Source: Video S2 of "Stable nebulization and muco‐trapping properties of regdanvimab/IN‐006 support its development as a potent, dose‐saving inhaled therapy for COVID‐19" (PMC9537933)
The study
The authors reformulate regdanvimab, a human monoclonal antibody that neutralizes SARS-CoV-2, as IN-006 for nebulizing. They test how it withstands nebulization, how much reaches rat lungs and serum, and how virus-like particles (VLPs) move in human airway mucus with or without it.

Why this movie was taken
It is the antibody-treated member of a pair; the other movie shows VLPs in mucus without IN-006. The VLPs carry the spike protein and are labelled with GAG-mCherry, so bright spots report fluorescent particles (shown here in yellow). There are no cells: the sample is about 10 µl of fresh, undiluted mucus from extubated endotracheal tubes, incubated with VLPs and IN-006 at 37°C for about 30 min before imaging. Single panel, 300 frames; the methods give 66.7 ms between recorded frames, but no clock or scale bar is shown. The donor and the antibody dose (1 µg/ml or 333 ng/ml in the study) are not stated for this movie.

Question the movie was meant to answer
How do SARS-CoV-2 VLPs move in human airway mucus when IN-006 has been added?

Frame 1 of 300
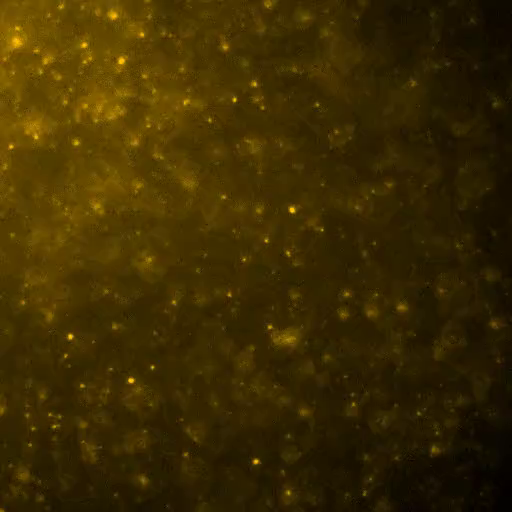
Spike-bearing VLPs sit here in human airway mucus, a hydrated gel of mucins, mainly MUC5AC and MUC5B, whose entangled strands leave fluid-filled pores. In an airway, cilia sweep this gel away with whatever it holds, so a virus must diffuse through it to reach the epithelium. This sample has no cells or beating cilia, so the VLPs should move only by thermal jostling, plus any drift or relaxation of the gel itself.

Coronavirus-sized particles, around 100 nm, can fit through many mucus pores if they do not stick. IN-006 binds spike, and work on other viruses suggests that IgG Fc makes weak, brief contacts with mucins. One antibody barely slows, but many on one virion could together tether it to the mesh. The movie tests whether that happens here.

After about 30 minutes with antibody, GAG-mCherry marks many VLPs scattered through the gel as separate compact points, with blurred ones probably lying above or below focus. Larger hazy patches may be VLP clusters, particles held on mucus debris, or out-of-focus signal; antibody crosslinking is possible but unproven. The dimmer side probably reflects uneven illumination, so it need not hold fewer VLPs. One frame cannot separate trapped from diffusing particles; their displacement over the coming seconds will.

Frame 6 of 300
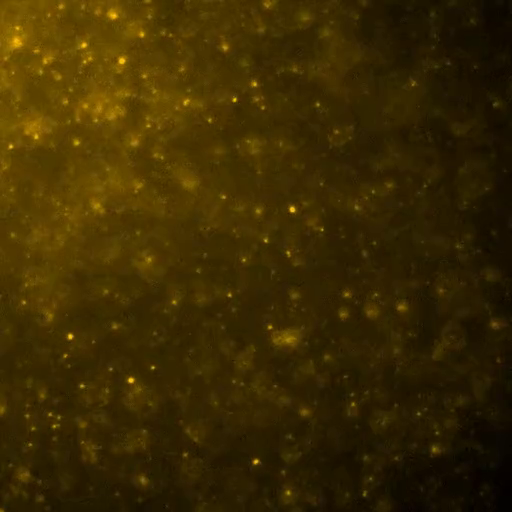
Most of the VLPs that can be followed are held in place by the mucus over this third of a second. Bright points and their dimmer neighbours keep the same arrangement, with no clear wandering and no shared drift, so the gel itself is also nearly still. A free 100 nm particle in water at 37°C would diffuse roughly 3 µm in this time, enough to scramble close groups of points. The tight groups here stay intact, so these VLPs are probably bound to the mesh or caged in small pores.

Multivalent IN-006–mucin tethering would explain this: even if each Fc contact lasts briefly, others hold while one lets go. Direct sticking to mucus, tight pores or clustering could do the same, so only the antibody-free movie can assign the cause. The hazy patches also persist, which fits material lodged in the gel. Fast particles could blur below detection, and faint points flicker too much to track, so a mobile minority is not excluded.

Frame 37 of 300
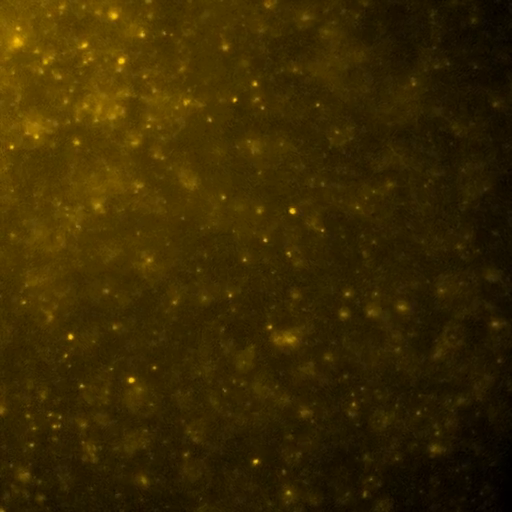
The mucus keeps its grip on most VLPs for a further two seconds, while a free 100 nm particle would wander about 7 µm. Nearly every bright GAG-mCherry point stays within a fraction of its own width. The points share a barely measurable shift, under a tenth of a spot's width and away from the brighter side, so the gel is creeping very slowly or the stage is drifting.

A mobile minority now shows itself. One faint VLP, below and beside the elongated hazy patch, comes into view and then settles into a small wander, probably entering the focal plane, although the early frames are heavily compressed. Another, further toward the dimmer side, moves by more than a spot's width while the bright VLPs next to it stay put. Gel motion would have carried the neighbours too, so these two are probably diffusing through pores with few attachments.

The longer hold of the majority makes a brief pause in a pore less likely and favours binding or tight caging. Fc–mucin bonds are weak and short-lived, so if IN-006 is the tether, many antibodies per VLP must share the load, and VLPs carrying fewer could be the ones that roam. Direct adhesion could vary between particles in the same way.

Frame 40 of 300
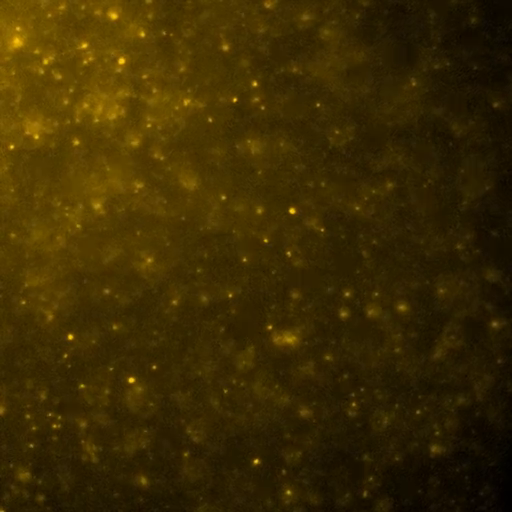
The mucus still holds the VLPs, and no visible change occurs over this fifth of a second. The bright GAG-mCherry points stay at their sites in each successive frame, including those beside the hazy patches, whereas a free 100 nm particle would typically wander about 2 µm in this time.

This adds one detail to the earlier, more widely spaced comparisons: the trackable VLPs make no visible hop out and back between frames. Any release from the mesh is therefore probably rare, too short in distance to resolve, or over in less than one frame. That fits several IN-006–mucin contacts sharing the load, so that losing one does not free the particle, but direct adhesion or a tight pore would look the same. The slight changes in faint points are no larger than the flicker between frames and do not show VLPs escaping.

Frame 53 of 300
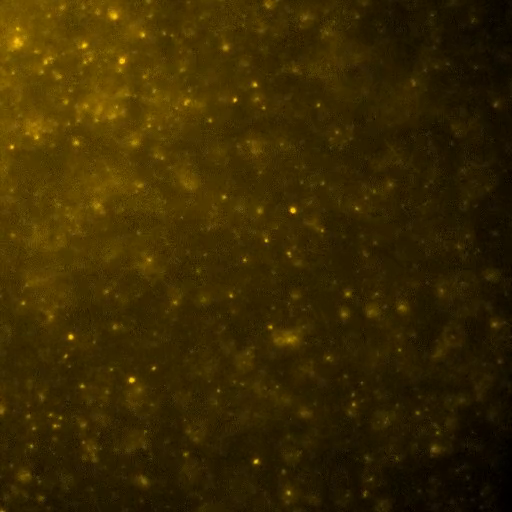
The mucus holds nearly all the VLPs, but two faint ones move freely while their neighbours stay put. Over about 0.9 s the bright GAG-mCherry points, blurred neighbours and hazy patches keep their arrangement, although a free 100 nm particle would wander roughly 5 µm.

The faint VLP below and beside the elongated patch travels about two spot widths, frame by frame. The second, toward the dimmer side, also travels nearly two widths, past a bright VLP that does not move. Both can be followed continuously, so each is one particle diffusing through the gel, not two particles exchanging brightness. Connected, fluid-filled paths must therefore be open to particles of this kind, at least locally, which argues against pores that are too tight everywhere.

Most points also share a shift of a few hundredths of a spot's width, as slow gel creep or stage drift would give. The contrast between roaming and held VLPs fits a gel that traps by attachment, with IN-006–mucin contacts or direct adhesion too few on these two particles. Larger local pores or smaller particle size could also set them apart.

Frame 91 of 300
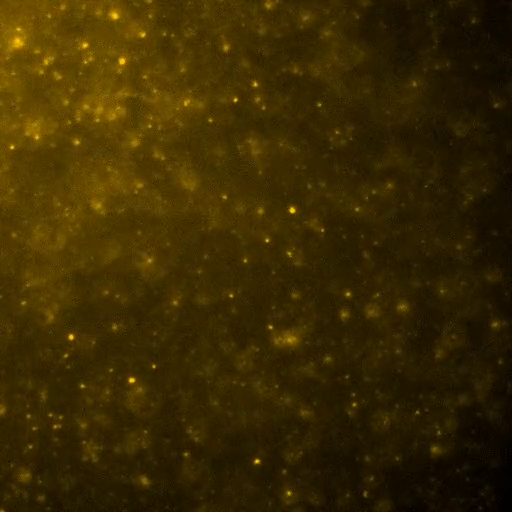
The mucus holds most VLPs through another 2.5 s, while the two mobile ones keep wandering and then fade. Bright GAG-mCherry points, the small group low in the field and the hazy patches keep their sites and spacing, although a free 100 nm particle would wander about 8 µm.

The faint VLP beside the elongated patch turns back along its path and is gone from view after about a second and a half. The one toward the dimmer side moves another spot's width or more and dims over the same time. Reversal is what diffusion gives and flow does not. Their loss while neighbours remain visible fits particles leaving the focal plane, so they were probably moving in depth too, although bleaching or compression could help to hide them.

The held majority keeps shifting together, now by about a quarter of a spot's width since the start, at a steady pace. This slow shared motion is creep or drift, not diffusion. Motion relative to neighbours stays small, which favours VLPs tethered or caged in an elastic mesh. Several IN-006–mucin contacts per VLP could provide this hold, but direct adhesion still could too.

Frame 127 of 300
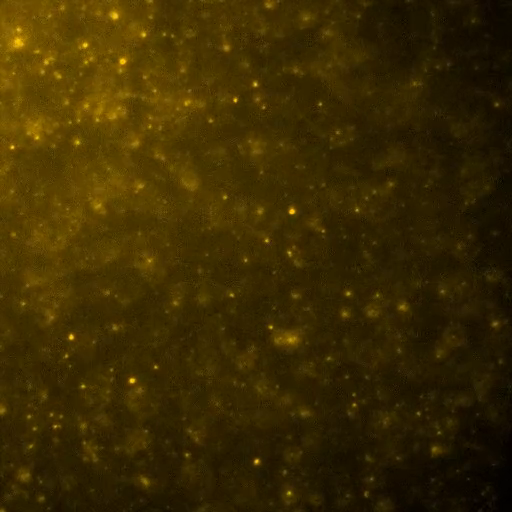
The mucus still holds most VLPs after another 2.4 s, about 8.4 s since the movie began. Bright GAG-mCherry points and hazy patches keep their layout and share a further slow shift of about a tenth of a spot's width, so the gel shows no breakdown.

One fainter VLP in the lower part of the field shifts by more than half its own width, while a bright neighbour moves far less. Creep alone would carry both, so the fainter particle is probably on a more flexible strand, has fewer attachments or sits in a roomier pore. It stays nearby, so this is local slack. By contrast, a small VLP on the dimmer side of the brightest central one appears, moves two to three spot widths in under a second and is lost, as expected of an unattached particle crossing the focal plane.

A free 100 nm particle would diffuse about 10 µm in any one direction in 8 s, enough to cross a thin airway mucus layer. Holding most VLPs this long would therefore delay infection and, in a living airway, leave time for cilia to remove them. The few that roam are the ones that could still reach cells. Whether IN-006 supplies the hold still depends on the untreated movie.

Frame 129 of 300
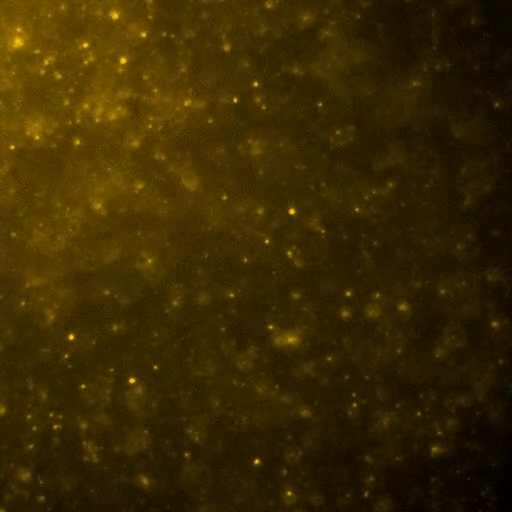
The mucus keeps its hold on the VLPs, with no visible change over this 0.13 s. Bright GAG-mCherry points, the fainter points near them in the lower part of the field and the hazy patches all stay in place to within a small fraction of a spot's width, whereas a free 100 nm particle would typically wander about 2 µm. A small dark patch that appears in the haze is probably video compression, not a pore opening or material leaving.

The looser motion noted earlier for one faint VLP produces no clear step here. That is expected if it comes from slow bending of a mucin strand or occasional rearrangement within a pore, but so short an interval cannot tell these apart. The stillness fits several IN-006–mucin contacts per VLP, and equally direct adhesion or tight caging.

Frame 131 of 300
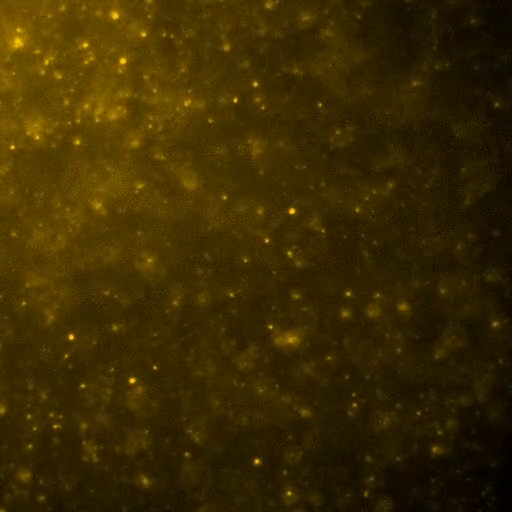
The mucus still holds the VLPs, with no visible change over this 0.13 s. The bright GAG-mCherry points, the crowded group on the brighter side and the hazy patches stay in place in every frame. The small differences in faint points and background haze look like compression noise, and the dark patch noted earlier is already fading, so nothing suggests a pore opening or a VLP leaving.

Crowded and isolated VLPs are equally still, so the hold does not seem to depend on being part of a cluster. This fits each particle having its own attachments to the mesh, possibly through several IN-006 molecules, but direct adhesion or tight pores could also act on each particle separately. So short an interval adds little about rare release or slow strand bending.

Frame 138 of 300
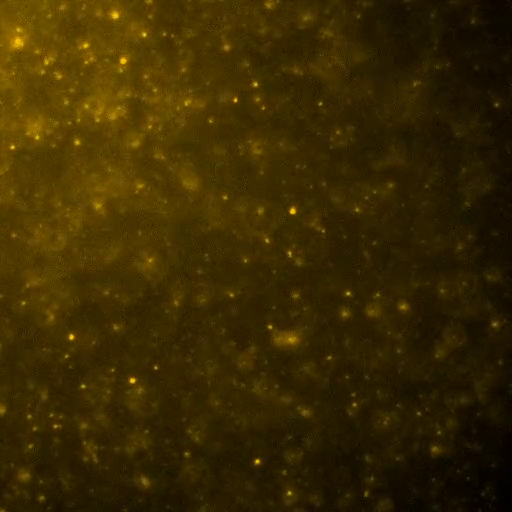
The mucus still holds the trackable VLPs, with no escape or rearrangement visible over about 0.5 s, while a free 100 nm particle would wander roughly 3.5 µm. The bright GAG-mCherry points keep their sites, and the crowded group and pale patches on the brighter side keep their internal pattern, so VLPs or debris there are not visibly joining or separating.

The slow shared shift seen over longer intervals is too small to resolve here. The brightest central VLP seems to move slightly, but the elongated patch and bright points lower in the field do not clearly follow, and all these changes are close to tracking error, so there is no evidence of one region of gel flexing on its own. Over half a second the mesh behaves as a solid that carries its VLPs. Several IN-006–mucin contacts per VLP would give this, and equally direct adhesion or tight cages.

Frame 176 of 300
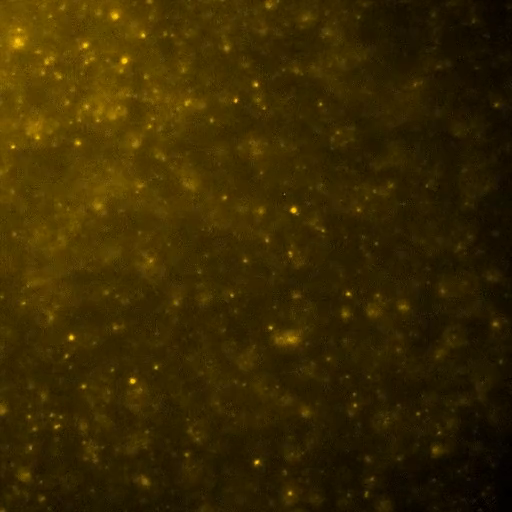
The mucus holds nearly all the trackable VLPs through another 2.5 s, about 11.7 s in all, while a free 100 nm particle would wander about 8 µm in this interval. The bright GAG-mCherry points and hazy patches keep their arrangement, and together they shift by less than a tenth of a spot's width in the same direction as before.

The brightest central VLP departs from this shared shift by under half its width, and a few fainter ones depart in other directions. Such small, uncorrelated shifts fit each VLP jiggling on its own strand or in its own pore, but they are close to tracking error. One faint VLP comes into view within the blurred row beside the elongated patch, stays there for about a second, then fades while its neighbours remain. It could have drifted through the focal plane, although noise in a faint point could look similar.

The interval is as long as the one ending at frame 91, and after the shared shift is set aside the motion of held VLPs is similarly small. That favours stable confinement over gradual loosening. Several IN-006–mucin contacts per VLP could maintain it, as could direct adhesion or tight caging.

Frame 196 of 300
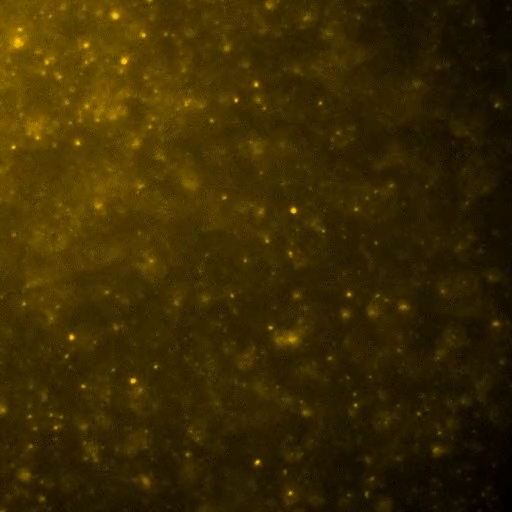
The mucus keeps the trackable VLPs in place for another 1.3 s, about 13 s in all, while a free 100 nm particle would wander about 6 µm in this interval. Bright GAG-mCherry points stay at their sites apart from the continuing slow shared shift, and the crowded region keeps its pattern of points and haze, with no joining visible.

A faint VLP near the brightest central one ends displaced by perhaps half its own width or more, while the bright one barely moves. Another faint VLP comes into view just above the blurred row and jitters there, although the row itself is still. Together with the looser and roaming VLPs seen earlier, this shows uneven confinement within a mesh that holds overall. Brighter spots may be VLP clusters, which could make more IN-006–mucin contacts and fit less easily through pores, so they would move less. That remains a guess: faint points are also located less precisely, and direct adhesion could vary between particles in the same way.

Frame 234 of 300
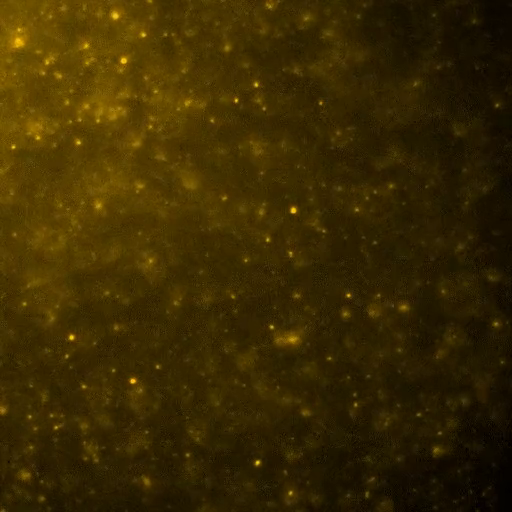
The mucus keeps its hold on nearly all the trackable VLPs for another 2.5 s, about 15.5 s in all, but at least two faint ones move through it. The VLP just above the blurred row wanders about three spot widths toward the row and then vanishes. Over a similar time another, on the dimmer side beyond the brightest central VLP, travels nearly as far past points that do not move. Both move in small successive steps, so they are diffusing, not jumping, and the loss of the first is probably an exit from the focal plane.

The bright GAG-mCherry points stay at their sites apart from the slow shared shift. A small VLP beside the elongated hazy patch is displaced a little more than the patch, which fits a VLP on its own flexible strand, but the difference is near tracking error. The patch neither sheds nor gains visible particles, as expected of a lodged clump or debris.

Several IN-006–mucin contacts could hold the majority while individual bonds break and re-form. VLPs with few such contacts would roam like these two, but weaker direct adhesion or locally wider pores remain possible.

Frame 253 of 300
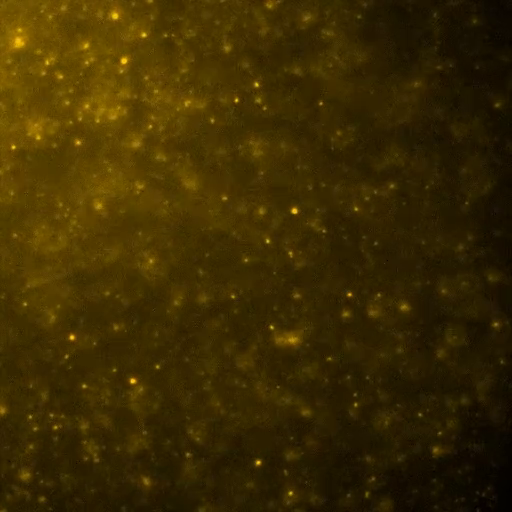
The mucus keeps the trackable VLPs in place for another 1.3 s, about 16.8 s in all, while a free 100 nm particle would wander about 6 µm in this interval. Bright GAG-mCherry points and the crowded region keep their arrangement, with no visible escape, and the slow shared shift continues at its earlier pace. The brightest central VLP ends displaced by rather less than half its width, more than the points around it. If real, this again suggests separate local jiggling, though it is close to tracking error. The elongated patch looks more diffuse, but its blocky edge suggests compression, not a clump coming apart.

No trackable VLP passes from moving to lasting capture: the mobile ones seen so far left view instead. The held population therefore looks like a steady state. That is expected if, during the 30-minute incubation, IN-006 had already coated spike and most particles had settled into the mesh. The movie shows the outcome of trapping, not its onset, and adhesion or caging without antibody could have reached the same state.

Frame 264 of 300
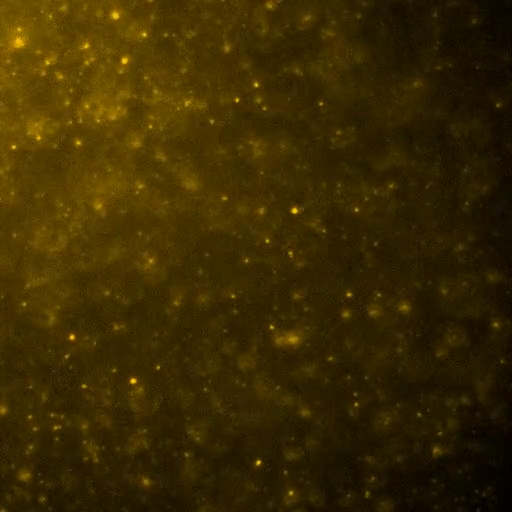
The mucus keeps nearly all the trackable VLPs in place for another 0.7 s, about 17.5 s in all, while a free 100 nm particle would wander roughly 4 µm in this interval. Bright GAG-mCherry points hold their sites, with no joining or clear gel flow.

A VLP below and to one side of the elongated patch brightens into view and moves by about its own width while the points around it stay put. It lies in the region where an earlier roaming VLP faded, so it may be the same particle returning to focus or a different one using the same open space. Either way, VLPs can enter this patch of gel, which suggests that its pores are passable and that the particle is poorly attached.

In the crowded region, a small group of faint points fades and sharpens again at about the same sites. This suggests that some faint VLPs that seem to vanish are still held there, their signal lost briefly to noise or compression. The elongated patch also looks compact again, so its diffuse look last time was not a clump breaking up. The steady hold of the majority still fits multiple IN-006–mucin contacts, direct adhesion or tight caging.

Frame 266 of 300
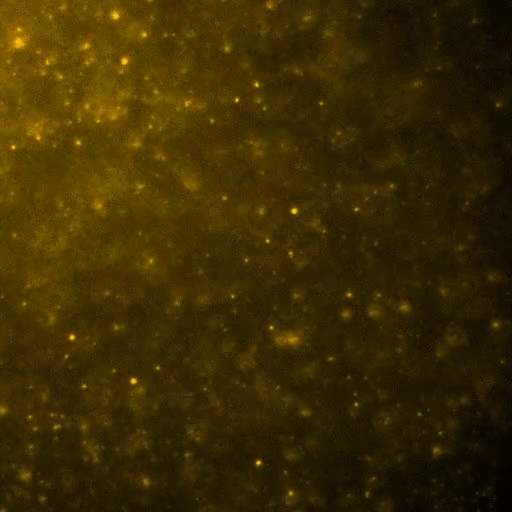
The mucus still holds the VLPs, with no visible change over this 0.13 s, about 17.7 s in all, while a free 100 nm particle would typically wander about 2 µm. The bright GAG-mCherry points and the elongated patch keep their sites. In the crowded region the same faint points persist, while the haze between them only changes grain, as expected from compression.

The blurred points beside the elongated patch stay as still as the sharp ones. If they are VLPs above or below focus, the hold extends through some depth of gel, which argues against particles simply being stuck to the chamber glass. Blurred motion is harder to detect, though, and some of these points could be clumps. Holding at several depths fits IN-006–mucin tethering throughout the mesh, and equally direct adhesion or tight pores.

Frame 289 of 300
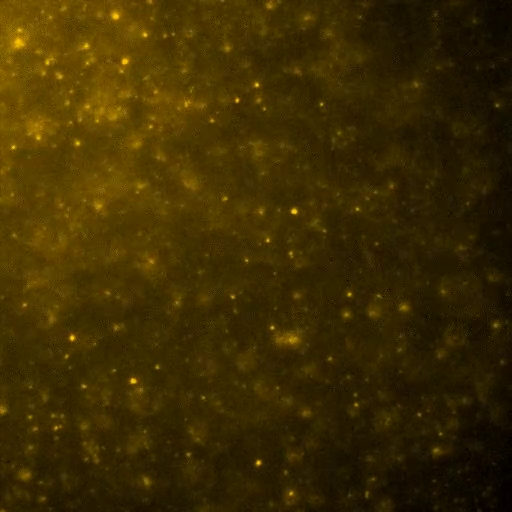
The mucus keeps nearly all the VLPs in place for another 1.5 s, about 19 s in all, while a free 100 nm particle would wander roughly 6 µm in this interval. The bright GAG-mCherry points, the blurred row beside the elongated patch and the crowded region keep their layout. The VLP that came into view below the elongated patch does not: it travels more than two spot widths, with pauses and a quick advance of well over a spot's width. Nearby points stay where they were, so it is moving through the gel. Pauses between advances would fit brief contacts with mucin or a narrow passage between pores.

Protection in an airway would need a longer hold than this, because cilia typically take minutes or more to carry mucus away. The steady confinement of most VLPs makes that plausible if several IN-006–mucin contacts re-form faster than all of them can break, but release over minutes is beyond this recording. Direct adhesion or tight caging could also hold VLPs this steadily, and the roaming VLP shows that whatever holds them does not hold every particle.

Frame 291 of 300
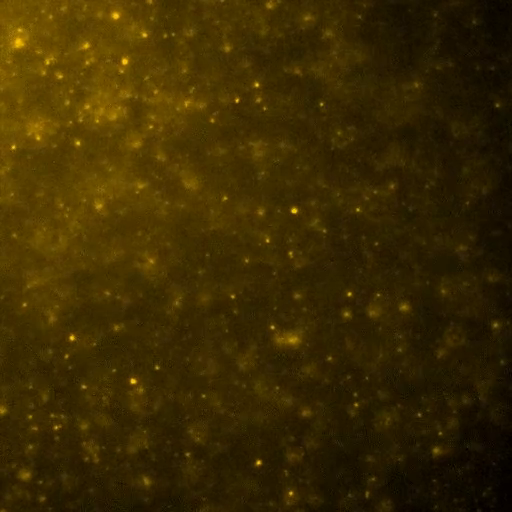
The mucus still holds nearly all the VLPs, with no clear change over this 0.13 s, about 19.3 s in all, while a free 100 nm particle would typically wander about 2 µm. The bright GAG-mCherry points, the elongated patch and the blurred row beside it keep their sites, and even the roaming VLP below the patch moves only a fraction of its width. In the crowded region the background haze smooths out, but the points and pale patches within it stay put, so this is compression, not VLPs or mucus material dispersing.

So short an interval cannot show slow creep or rare release. If IN-006 is the tether, single Fc–mucin bonds have probably broken and re-formed many times over the recording while other bonds on the same VLP kept it in place. In models of such weak tethers, it becomes exceedingly rare for all the bonds on a particle that carries many to let go at once (PMC5635012). Direct adhesion or tight caging would look just as still.

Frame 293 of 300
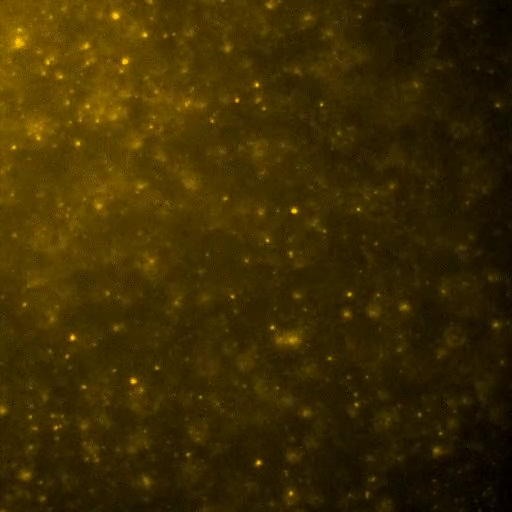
The mucus still holds nearly all the trackable VLPs over this 0.13 s, about 19.5 s in all. The bright GAG-mCherry points, the elongated patch and the crowded group keep their sites, and the new grain in the haze between them is compression, not mucin strands rearranging.

The VLP that has been roaming below the elongated patch is the exception: it moves by most of its own width while the VLPs around it stay put. Gel creep would carry its neighbours too, and this step continues a longer wander, so it is real motion through a pore or along a slack strand, not error in locating a faint point. Fewer IN-006–mucin contacts on that VLP could explain it, as could weaker direct adhesion or a locally wider pore.

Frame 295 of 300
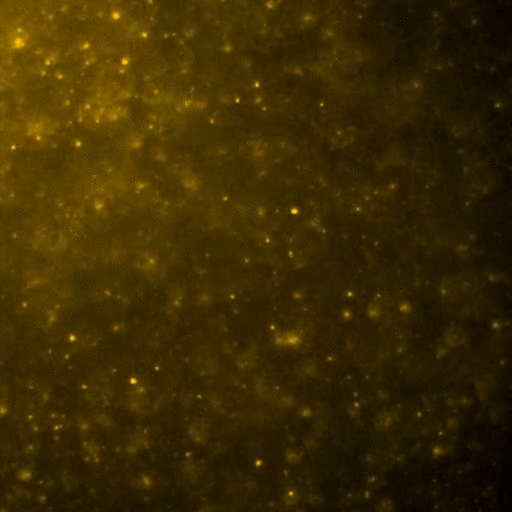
The mucus keeps its hold on nearly all the trackable VLPs, with no clear change over this 0.13 s, about 19.6 s in all, while a free 100 nm particle would typically wander about 2 µm. The bright GAG-mCherry points, the elongated patch and the blurred row beside it stay at their sites in each frame. In the crowded region the haze only loses and regains grain from compression, while the points and pale patches in it persist.

The roaming VLP below the patch nearly stops for these frames. Alternating steps and pauses are expected of a particle that diffuses between obstacles or makes brief contacts, so this pause is too short to count as capture. Several IN-006–mucin contacts per VLP could make such contacts last for the majority, but direct adhesion or tight caging would hold them just as well.

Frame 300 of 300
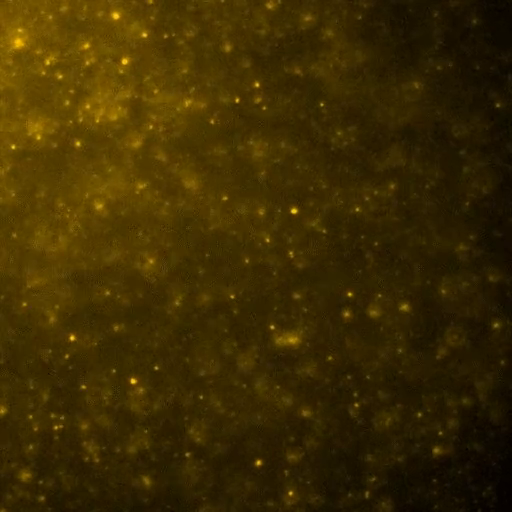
The mucus still holds most trackable VLPs as the recording ends, about 19.9 s in. Over this last 0.33 s the bright GAG-mCherry points, the elongated patch and the crowded region keep their sites, and the roaming VLP below the patch shifts by about half its width. A few faint points in the small group low in the field sharpen beside their neighbours, more likely from a change in noise or compression than from VLPs arriving.

Over the whole movie a free 100 nm particle would wander roughly 20 µm, yet the bright VLPs end less than about a spot's width from where they began, and most of that is a slow shift they share. A small minority, faint and usually seen for only a second or a few, wander several spot widths and come in or out of view. With IN-006 present, most trackable VLPs are therefore held in a nearly static, probably elastic mesh that a few still pass through, and fast or very dim particles could be missed. Many weak Fc–mucin contacts per VLP would explain the hold, but showing that the antibody is responsible, rather than direct adhesion or tight pores, needs the untreated movie.

